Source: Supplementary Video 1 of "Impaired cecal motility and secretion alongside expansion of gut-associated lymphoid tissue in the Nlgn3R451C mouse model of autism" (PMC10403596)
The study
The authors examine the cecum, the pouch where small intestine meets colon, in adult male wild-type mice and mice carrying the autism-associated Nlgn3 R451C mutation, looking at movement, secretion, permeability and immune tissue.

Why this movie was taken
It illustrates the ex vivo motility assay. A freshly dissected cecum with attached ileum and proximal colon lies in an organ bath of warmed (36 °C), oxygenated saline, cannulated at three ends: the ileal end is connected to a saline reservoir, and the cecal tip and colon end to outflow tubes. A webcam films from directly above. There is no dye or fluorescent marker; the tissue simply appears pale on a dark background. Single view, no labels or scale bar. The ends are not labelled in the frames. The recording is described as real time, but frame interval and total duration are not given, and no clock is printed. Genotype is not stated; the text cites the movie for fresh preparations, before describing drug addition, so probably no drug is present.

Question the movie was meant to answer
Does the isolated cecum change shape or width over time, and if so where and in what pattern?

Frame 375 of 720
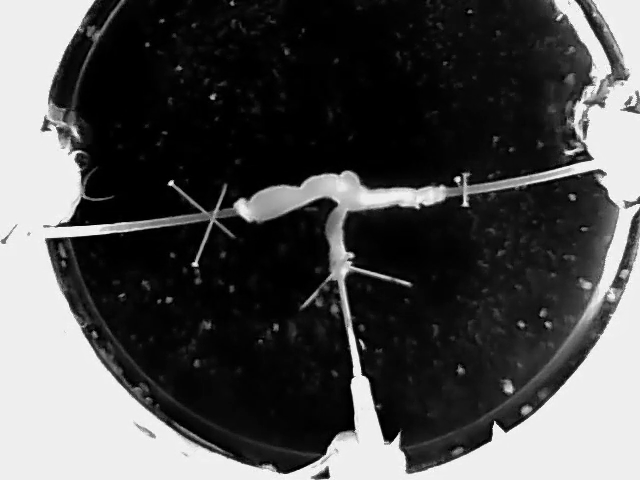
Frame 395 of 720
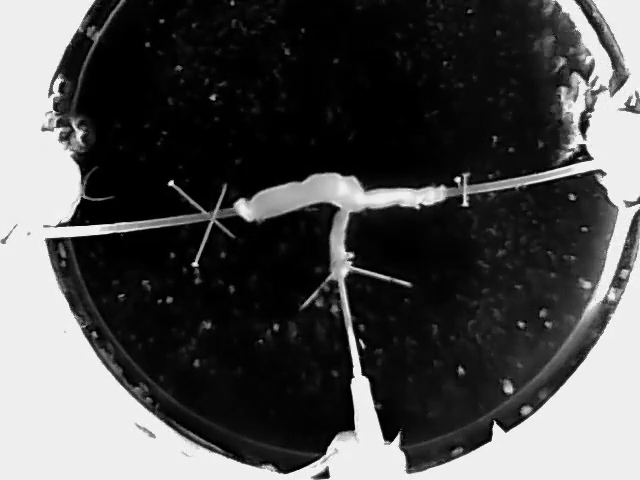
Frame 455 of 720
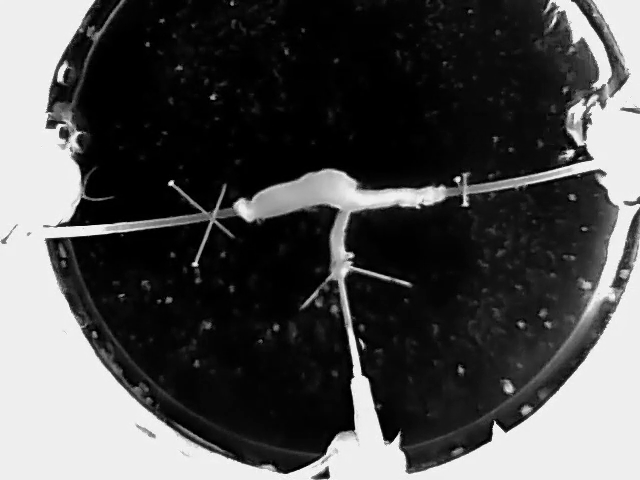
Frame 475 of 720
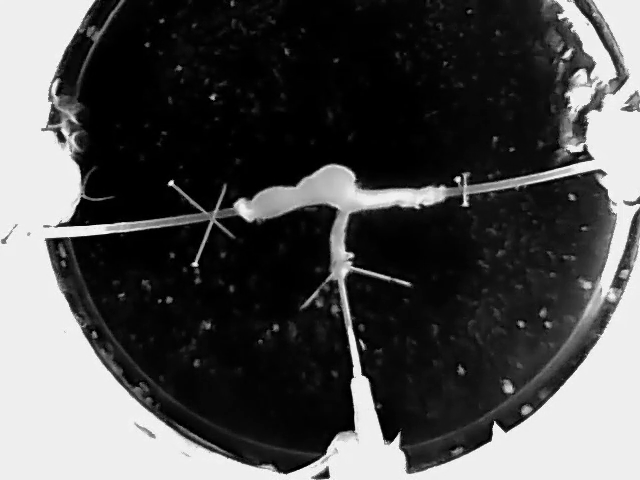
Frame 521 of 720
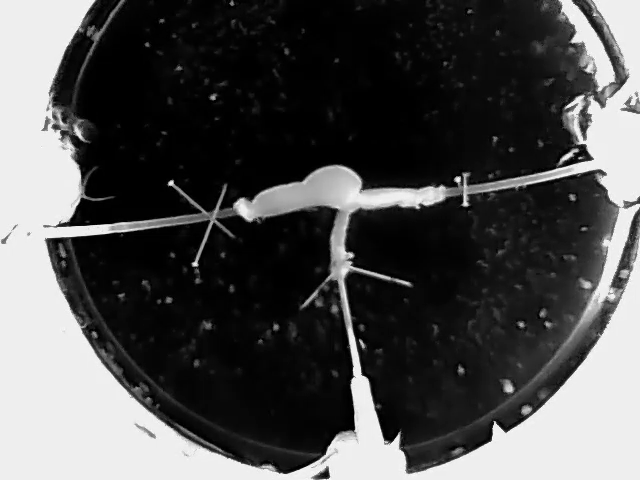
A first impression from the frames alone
The tightest mid-body contraction comes after strong basal beating has stopped. Seen: the wall beside the junction narrows seven times up to about frame 377 and then gives no strong beat. The mid-body nevertheless steps inward from about frame 462 and reaches its narrowest calibre near 489-497, with only a faint basal shoulder. In most earlier cycles the base led and the body followed. Inference: the mid-body can be excited without a strong basal beat, so the cecum may hold two coupled but separable generators, and the basal silence near 400-460 was not whole-organ failure. A low filling volume could also let the same muscle force close the body further.

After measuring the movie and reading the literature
Last cecal squeeze deepens as base relaxes
At the end of the one contraction burst filmed in an isolated mouse cecum, part of the middle of the pouch pinched as tightly as, or slightly more tightly than, in any earlier beat while the wide base was reopening, and the timing fits one more base-to-tip wave that was weak at the base rather than a separate mid-pouch generator.

What this movie cannot test comes first: there is one burst, one preparation and one terminal event, with no nerve block, cut or calcium signal, so everything about cause is inference.

The burst opens with a contraction creeping from tip to base, continues with six reverse beats, and is over by about frame 520. This is the paper's cecal motor complex.

The reader's event is real but narrower than stated. Beside the junction the last strong beat is at frame 375; afterwards that wall never falls more than 1.8 px, against 5-10 px before. Yet from about frame 455 the mid-body narrows by 9.2 px to 20.7 px at frame 489, against an earlier best of 22.0 px. A sharp notch separates it from a ballooning base. It is the tightest beat in only 7 of 33 body sections; 5 tie and 21 were tighter earlier.

The base was not silent. It was still at 75% of its resting chord at frame 453, and its outer wall made a 1.7-2.4 px inward move ending at 451, against at most 0.18 px in the quiet period. Onset then runs base to tip at 0.34-0.39 frames per pixel, inside the range of the six earlier reverse beats (0.06-0.61); 7 of 7 are base-first. The amplitude grows on the way, from 1.5 px at the neck to 12.7 px.

Some measurements oppose this. Inside the mid-body the order is slightly reversed, the notch drifts baseward at the end, and the averaged base trace barely shows the dip. Filling matters ambiguously: beats starting from a smaller body tended to close tighter (rho 0.75, p 0.052, n=7), but the last beat started from the third-largest body. Fluid appears to move into the base, but base size did not predict depth (rho 0.08, n=9).

I favour a final reverse wave, weak at the base and strong further along (about 68%). A separate mid-body generator gets about 15%.

The paper partly contains it. Its wild-type example shows late streaks in the body after the base starts to reopen, and the mutant example has one too. Under tetrodotoxin the mid-cecum still narrows with a wide base; the authors assign residual activity to the ileocecal junction. They measured only the first forward and first reverse contraction. Latent regional rhythm is known from embryonic chick caecum. What is new is one measured terminal beat, a modest detail.

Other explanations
1) Independent mid-body generator firing without the base, about 15%. FOR: reversed onset order inside the mid-body, consistent with a focus near p290-p298; the opening contraction reaches the mid-body before the neck; Fig 1D shows intermittent narrowing at about 17-23 mm in TTX while 11-15 mm stays wide. AGAINST: neck onset (p322 at 453) precedes mid-body onset (461-469) and the base dips before both; 7 of 7 beats base-first; 1 event only.
2) Short terminal forward contraction, or a reverse wave meeting one, about 10%. FOR: final baseward notch drift and the reversed local order. AGAINST: neck contracts first.
3) Low filling as the main reason for the tight closure, about 5%. FOR: across seven mid-body minima, beats starting from a smaller body area closed tighter (rho 0.75, p 0.052). AGAINST: the final beat breaks that trend, starting from 1994 px2, third largest of the seven (1842-2054), and still closing to 19.4 px. Total area (rho 0.46, p 0.29) and base area (rho 0.32, p 0.48) do not predict depth. Projected area is not volume, so this is weakened rather than excluded.
4) Drift, frame repeats or threshold artefact, about 2%. AGAINST: no duplicates, three thresholds agree, flat quiescent traces.

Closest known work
PMC10403596 (source, opened): nearest. Same assay and movie; reports forward/reverse clusters and plots late body-only streaks. Left as new: a measured account of one terminal beat, weak at the base and as tight as any in part of the mid-body.
PMC11903454 (passages opened): embryonic chick caecum; wave origins lie at the ends, and fragments of other regions reveal a suppressed latent rhythm. Same idea of regional excitability; differs in species, age and the cutting test.
PMC3618275 (passages opened): rat colon; retrograde contractions, rhythmic proximal activity after TTX, ripples after each long contraction. Different organ and species.
PMC5900429 (passages opened): mapping review; shows rabbit caecal ladder contractions and cites Hulls et al. 2012 on rabbit caecum, which I could not read.
PMC5307310, PMC5401895, PMC8355373: search listings only, not opened.

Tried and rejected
Vertical column widths: distorted by the slanted axis and ileal branch; replaced by perpendicular chords. Radial distance from a fixed point: biased by junction movement; corrected in a check. Cross-correlation with the base gave ambiguous lags (base-neck 50, base-mid -30 frames) and was not used; neck-mid +4 (r 0.59), mid-tip +14 (r 0.61). Concurrent base size as predictor of depth: rho 0.08, n=9. Counting neck minima in the 50 frames before each mid-body minimum was uninformative, because it misses simultaneous minima and catches the previous beat; for the final beat the neck minimum at 469 does precede 491. A draft statement that the body was larger at frame 453 than before earlier beats was wrong (2054 and 2024 px2 before two of them) and is withdrawn. Base brightness is confounded by folding. Seconds were not used because the frame rate is unknown.

